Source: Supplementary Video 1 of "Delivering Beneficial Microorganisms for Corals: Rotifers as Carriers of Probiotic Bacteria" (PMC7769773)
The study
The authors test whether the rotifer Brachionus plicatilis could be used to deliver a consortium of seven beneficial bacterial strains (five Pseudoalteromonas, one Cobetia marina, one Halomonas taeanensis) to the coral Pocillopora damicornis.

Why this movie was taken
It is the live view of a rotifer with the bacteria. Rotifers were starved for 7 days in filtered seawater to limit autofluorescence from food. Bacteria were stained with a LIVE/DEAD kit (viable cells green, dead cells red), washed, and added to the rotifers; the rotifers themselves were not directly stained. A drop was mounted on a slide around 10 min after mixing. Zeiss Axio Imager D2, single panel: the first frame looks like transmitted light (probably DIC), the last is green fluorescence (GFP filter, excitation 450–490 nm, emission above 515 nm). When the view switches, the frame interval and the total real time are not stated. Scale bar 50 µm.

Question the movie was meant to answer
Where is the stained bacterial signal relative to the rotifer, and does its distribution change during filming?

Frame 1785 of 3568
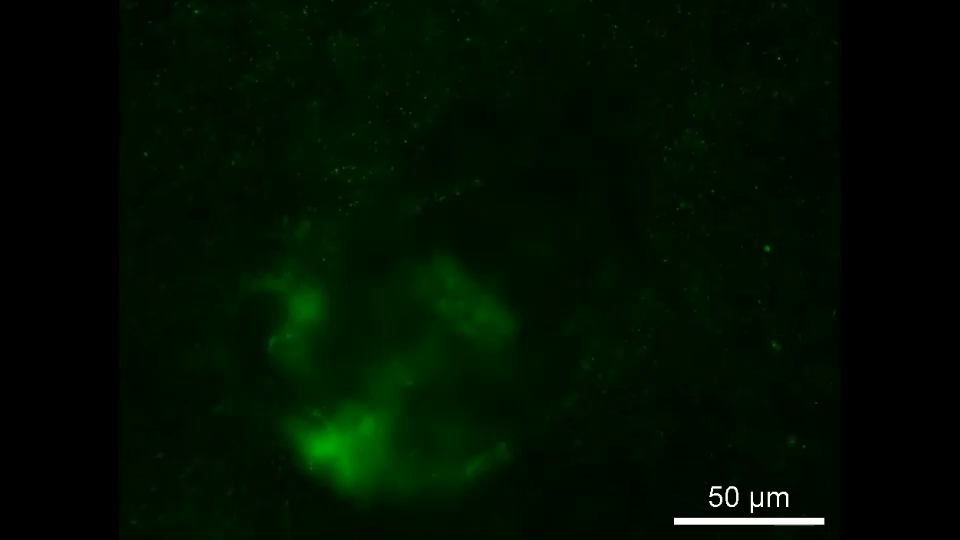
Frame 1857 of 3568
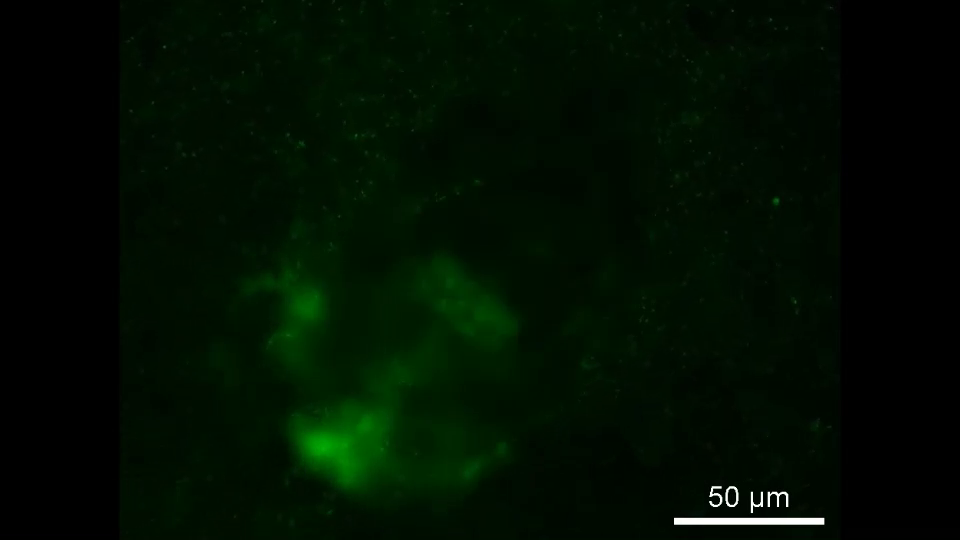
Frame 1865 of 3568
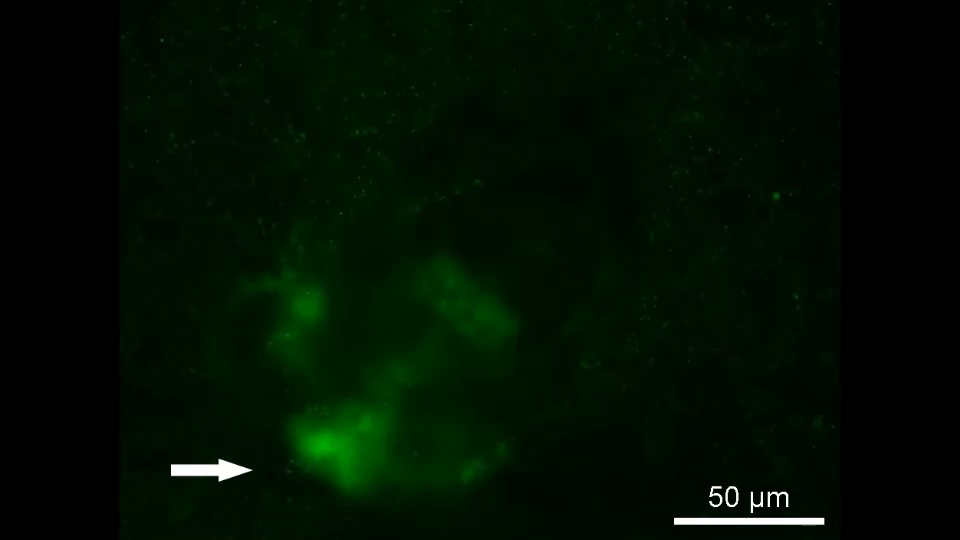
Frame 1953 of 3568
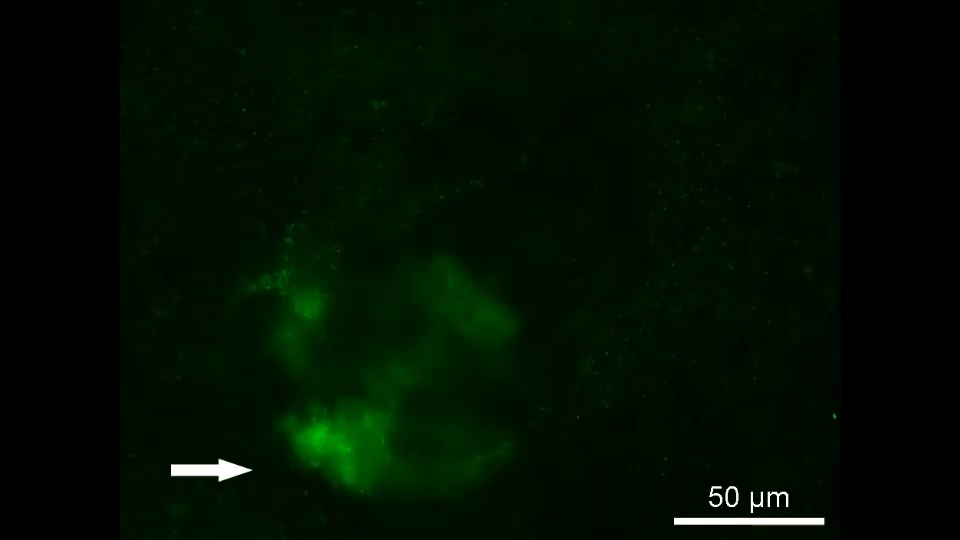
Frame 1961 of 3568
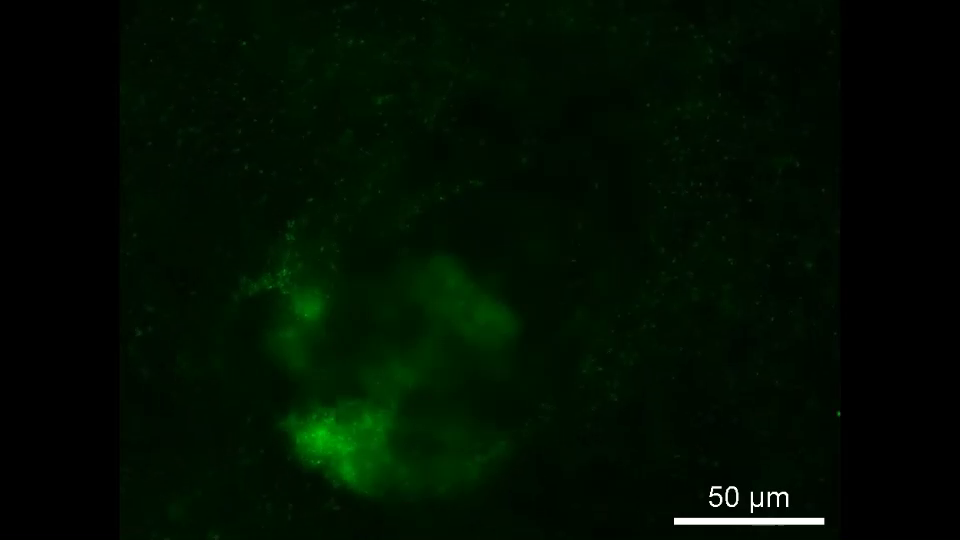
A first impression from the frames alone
The internal band lies across the body axis and meets the trail like the bar of a T. Frames: the band is about 35 µm long and runs from one smooth body toward the other, roughly across the corona–foot line, while the trail approaches along that line. The hind body stays mostly dark, and lumps in the band sharpen at a different depth from the coronal cells. Established knowledge: the mastax is a bilateral organ with side-to-side jaw elements, whereas gut contents moving rearward lie mainly along the body axis. Inference: the shape suits mastax, the front stomach wall or the paired gland region better than a column of swallowed bacteria passing rearward. Bacteria stalled in the mastax or autofluorescent jaws, muscle or gut wall are both possible. The notes place the band but do not explain its orientation.

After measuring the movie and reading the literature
Green band inside the rotifer is its jaw organ
In the one rotifer filmed, the green band lying crosswise inside the body sits on the chewing organ (the mastax) rather than along the gut, and the movie cannot tell whether trapped bacteria, transferred stain or the tissue's own glow makes it bright.

What cannot be tested comes first: there is no z-stack, no jaw stain and no matched control, and one animal was filmed. Location can be argued; the cause of the glow cannot.

The first reader saw a green band lying across the rotifer and meeting a faint trail like the bar of a T. It is there. The band lies about 90 degrees to the body axis in 15 of 15 time blocks at the stricter threshold; at the looser one 3 of 15 blocks merge with the halo. The trail runs near the midline from the mouth and reaches the band's middle, though blur may contribute.

The movie also answers the identity question the reader left open. The animal shifted less than a pixel between matched transmitted-light frames, 6 of 6, so fluorescence can be laid on anatomy. In 8 of 8 focal planes the band covers the jaw elements between the two smooth lateral bodies. Its lumps are mirror-symmetric about the body axis more than about other axes, in 3 of 3 time windows, moderately, with weaker secondary peaks. This suits a two-sided organ: mastax rather than stomach wall or gland. It is internal, because its pattern vanishes when surface bacteria are in focus.

The reader's argument from orientation is weaker. Stomach contents in Figures 2B and 3B also lie obliquely or crosswise, so "crosswise" alone does not exclude gut. Place and immobility do the work. The hind body shows no excess over the water, but the area just behind the mastax is slightly raised, so a few swallowed cells are not excluded.

What glows is open. Stained cells crowd the corona, and trapped bacteria would fit. Yet the band has few resolved spots, at most 11 per 1000 square micrometres against 101 in the corona at best focus, and the one fed, unstained animal in Figure 2B has a mastax glowing in a jaw-like pattern. The one starved animal, Figure 2E, is dark, which speaks against autofluorescence, but exposures are not given. Stain passed to tissue also fits. I put trapped bacteria at about 40%.

The passages read report uptake into stomach and intestine, and never a glowing mastax, yet Figure 3B shows a second example beside a filled stomach. Fluorescent beads are already reported in the mastax of this species (PMC9102492). Figures 4 and 5 add nothing on the interior. So this is ordinary rotifer anatomy seen in fluorescence. Its use is a caution: "ingested" rests more on Figure 3 than on this movie.

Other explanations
1. Column of bacteria travelling down the gut: no displacement in the band, no hind-body excess. Against me: slight excess just behind the mastax, which could be scatter or a few swallowed cells. 4%.
2. Front stomach wall or gastric glands: contours lie on the jaws. 6%.
3. Surface deposit: surface cells come into focus at another setting, when the band pattern vanishes. 3%.
These three compete on location and overlap in part with the 8% left to it. The next three compete on what glows.
4. Autofluorescence. For: mastax glows in a jaw-like pattern in the 1 fed unstained animal shown (Fig. 2B); brownness correlates 0.66-0.68 with green. Against: the brownest spot lies in front of the band; the 1 starved animal shown is dark (Fig. 2E), exposure not stated.
5. Stain moved to tissue. For: two-sided, immobile. Against: bacteria were washed; no direct evidence.
6. Trapped bacteria. For: resolved cells crowd the corona (101 spots per 1000 µm2 at best focus). Against: at most 11 spots per 1000 µm2 in the band, lumps broad (correlation halves near 5 px against under 3 px in corona). Depth blur could hide cells, so this is weak; a few lumps do pass the spot test.

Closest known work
PMC9102492 (opened, passages) is nearest: fluorescent 0.1 and 1 µm beads in B. plicatilis after 24 h, mainly in stomach and mastax, then intestine. Same: species, mastax as a site of particle fluorescence. Differs: beads, 24 h, fixed. Left as new: only the crosswise shape with bacteria about 10 min after mixing, in a live mount, and that Fig. 3B already pictures.
PMC7769773 (source, opened): Fig. 3B.
PMC12641657 (opened, passages): nanoplastics in the digestive tract of B. plicatilis, controls dark; mastax not in the passages returned.
PMC13197250 (opened, passages): beads in B. caudatus, whole-animal intensity.
No direct paper on rotifer jaw autofluorescence found; the search covers titles and abstracts only.

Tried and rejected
Bleaching as a separator of stain and autofluorescence: background-subtracted loss band 13%, corona 8%, trail 17%; confounded by focus. Brown pigment as source: maximum lies ahead of the band. Mirror symmetry first run only against midline offsets (weak); rerun against axis angles, peak at the body axis in 3 of 3 windows, moderate. Jaw grinding: not established either way; mastax frame change (0.3-1.3) resembles hind body (0.2-1.4) and follows focus, and only every sixth frame is kept. Orientation alone as a test: rejected, because stomach contents in Figs 2B and 3B also lie obliquely or crosswise. Dark hind body as proof of no swallowing: narrowed, because the granular region behind the mastax is slightly raised.

